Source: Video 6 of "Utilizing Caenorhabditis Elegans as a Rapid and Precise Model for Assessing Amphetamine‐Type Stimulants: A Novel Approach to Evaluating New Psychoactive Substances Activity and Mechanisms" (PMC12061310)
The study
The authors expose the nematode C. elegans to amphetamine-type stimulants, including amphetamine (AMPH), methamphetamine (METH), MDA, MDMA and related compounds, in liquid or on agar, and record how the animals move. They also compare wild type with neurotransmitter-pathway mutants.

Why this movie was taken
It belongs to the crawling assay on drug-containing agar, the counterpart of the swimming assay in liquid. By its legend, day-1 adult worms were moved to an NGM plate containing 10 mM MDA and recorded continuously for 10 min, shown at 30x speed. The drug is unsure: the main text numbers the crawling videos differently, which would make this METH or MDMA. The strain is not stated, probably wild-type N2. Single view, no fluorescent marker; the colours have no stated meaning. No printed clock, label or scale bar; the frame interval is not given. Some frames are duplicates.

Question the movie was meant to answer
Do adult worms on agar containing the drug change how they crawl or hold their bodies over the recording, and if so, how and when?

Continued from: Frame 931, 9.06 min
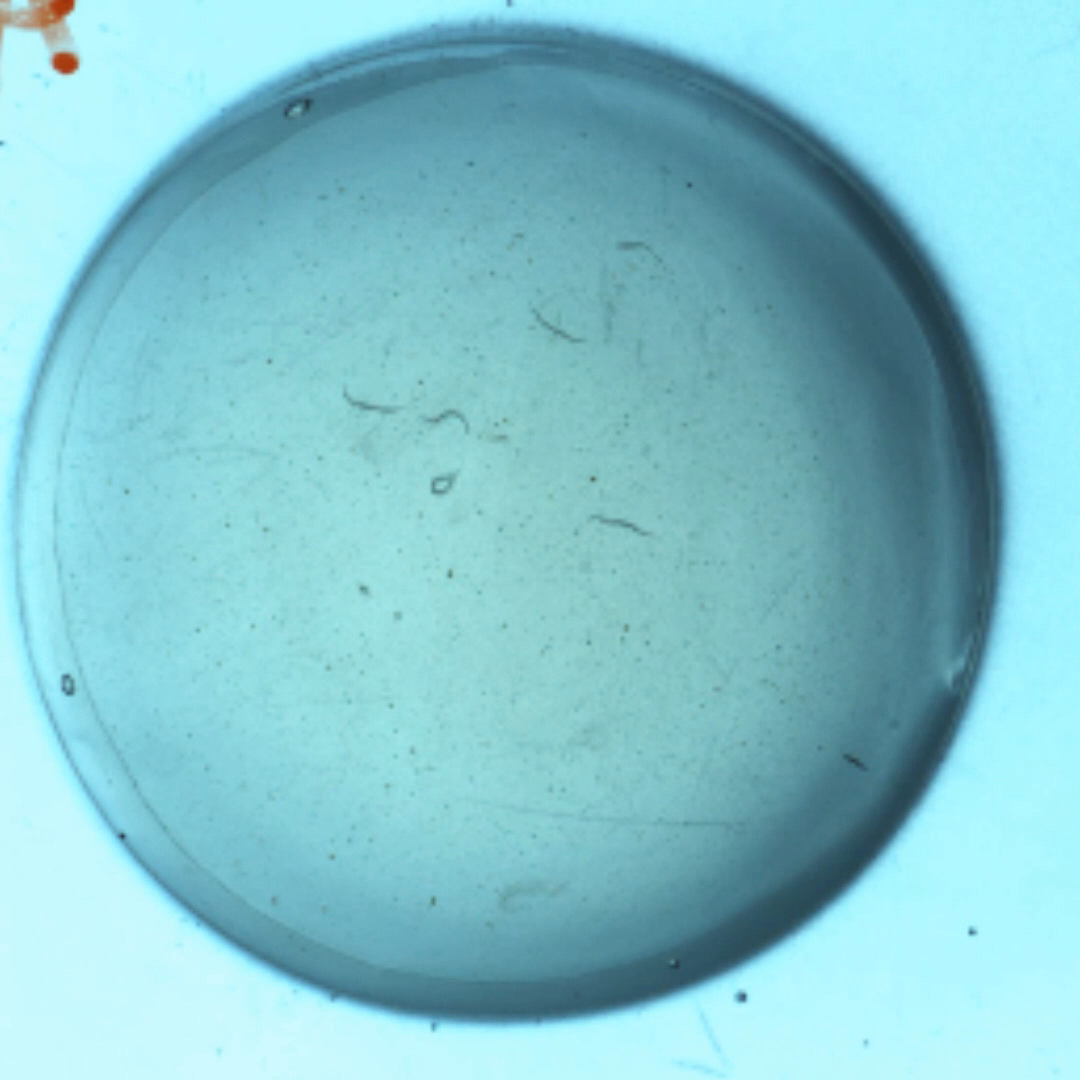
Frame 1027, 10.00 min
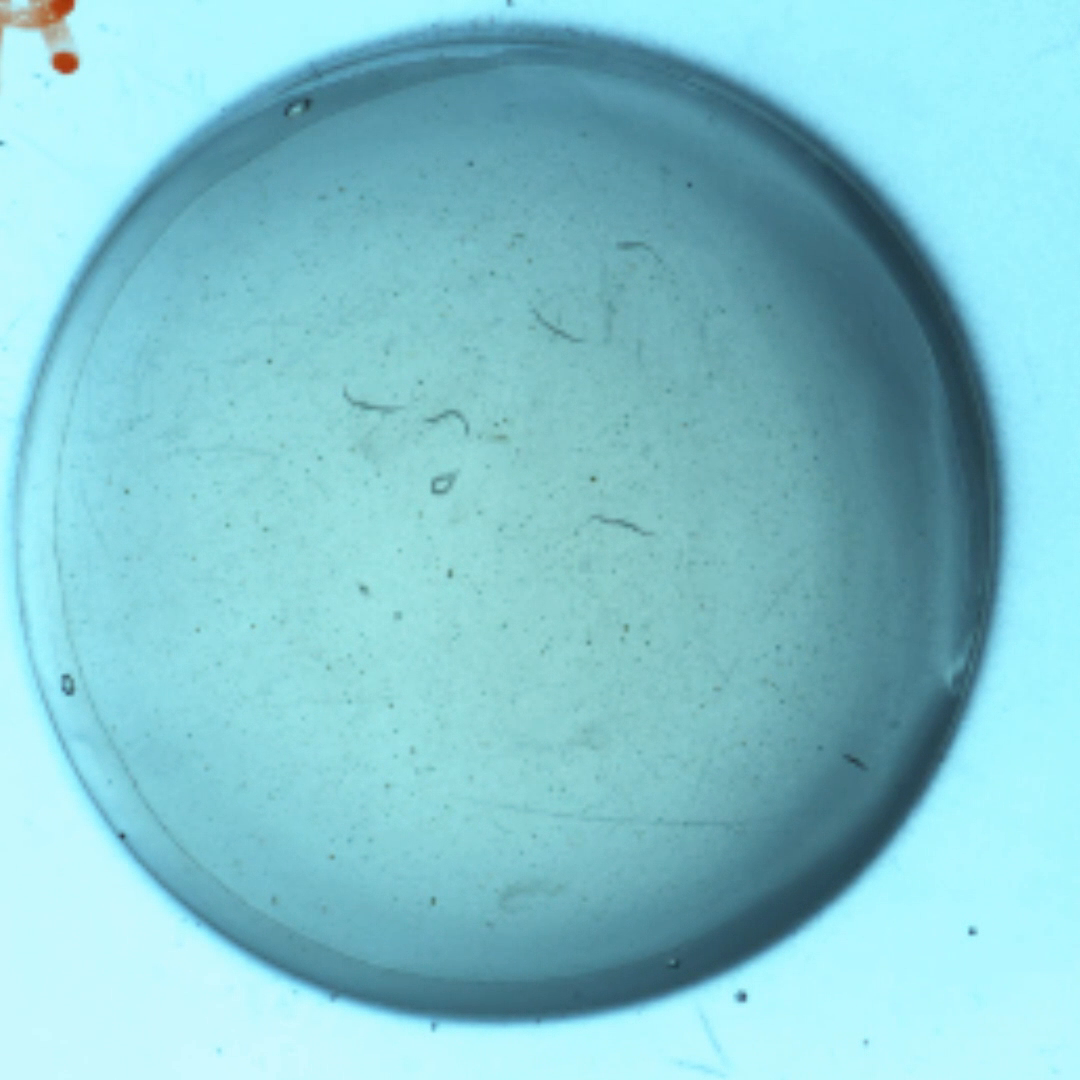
The worms stay almost completely still to the end of the recording, so the loss of movement lasts for at least this last minute rather than being a brief pause. The coiled worm's neighbour keeps the same two opposing bends, the ring remains closed after nearly seven minutes, and the others hold their shallow bends. The isolated worm shifts too little to count as crawling.

Across the movie, animals that could turn, uncoil and travel in their first minutes lost propulsion at different times, and their bodies came to rest in different shapes. This pattern fits a drug effect that builds with uptake, probably weakening motor drive or rhythm generation through disturbed monoamine signalling; in other work, monoamines such as serotonin and tyramine paralyse worms when applied from outside (PMC4415803). It fits less well with one shared contracted posture here. The persistent ring may owe its start to handling, but coils look like part of this drug family's effect: in the companion agar recordings labelled METH and MDMA, most adults end as closed rings, and in the AMPH one a few do. Without a drug-free control, touch test or washout, the cause and reversibility remain open.

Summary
A crawling worm passes alternating dorsal and ventral contractions along its body and pushes against the agar's surface film; monoamines tune that rhythm. Six adults are set down singly between about 0.27 and 2.60 min, so each has its own exposure clock; the faint arched body that appears at 2.20 min is one of them. The second worm crawls at about a quarter of a body length per second, backs up, curls its former leading end into a coil at 1.37 min, and opens it at 2.44–2.54 min. The first leaves its landing spot at about 2.14 min, crawls just over a body length, turns, and returns to stop there by about 3.4 min. The last arrival, landed at 2.60 min, is the main traveller until 4.25 min, then slows and stops by about 5.6 min. A straight worm that never travels is probably lifted and re-placed, and is a ring from 3.22 min. The third worm is the last to stop, creeping in short bouts until about 7.7 min. The arched worm never travels. Almost nothing moves by 9.06–10.00 min. The opening still best matches the views after about 8 min, so it comes from late exposure.

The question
The movie answers it partly. Crawling clearly declines: adults that travel at 0.79–1.11, 2.14–2.34 and 3.51–4.25 min end almost motionless. Timed from landing, the last progress comes about two minutes in for the second worm, three for the first and the traveller, and six for the third; two animals never travel. Posture does not converge here: final bodies are arched, gently bent, S-shaped or ringed, without shortening. A drug effect that builds with uptake is the likeliest cause. In the companion agar recordings labelled METH and MDMA most adults end as closed rings, and in the AMPH one a few do, so coiling probably belongs to the drug response although it lasts to the end in only one worm here. None of these recordings is a drug-free control, so handling and lack of food leave causation open, and the drug's identity is uncertain. No touch test separates quiescence, paralysis and death.

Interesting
1. The second worm's coil begins as the deep bend that normally follows a reversal, but holds for about a minute. Its loop widens at 1.90–2.20 min, pulls tight again by 2.28 min, then opens within seconds while the pick is setting down another worm. An omega turn prolonged by excess amine signalling is a guess (moderate confidence that the drive is reversible; low for the cause): in other work tyramine acting on SER-2 reduces GABA release onto ventral muscle during this turn (PMC3614513). Repeating the assay in tyramine-deficient and ser-2 mutants, with calcium imaging of dorsal and ventral muscle and controlled taps, would test this.

2. The other ring stays closed for nearly seven minutes, yet the gap inside it opens several-fold, mostly at 4.2–5.5 min, then stays constant after about 8 min. Its contraction may ease or be reshaped first, after which the surface film could simply hold the form (low confidence; one handled animal, coarse resolution). Floating such worms in buffer would separate tonic contraction from relaxation.

3. The third worm still reshapes its bends and creeps along its own path in separate bouts between about 6.2 and 7.7 min before stopping. The rhythm may become weak and intermittent before failing, rather than muscle failing first (moderate to low confidence). Motor-neuron imaging, optogenetic muscle stimulation, and washout in wild type and monoamine-pathway mutants, each timed from landing, could test this.

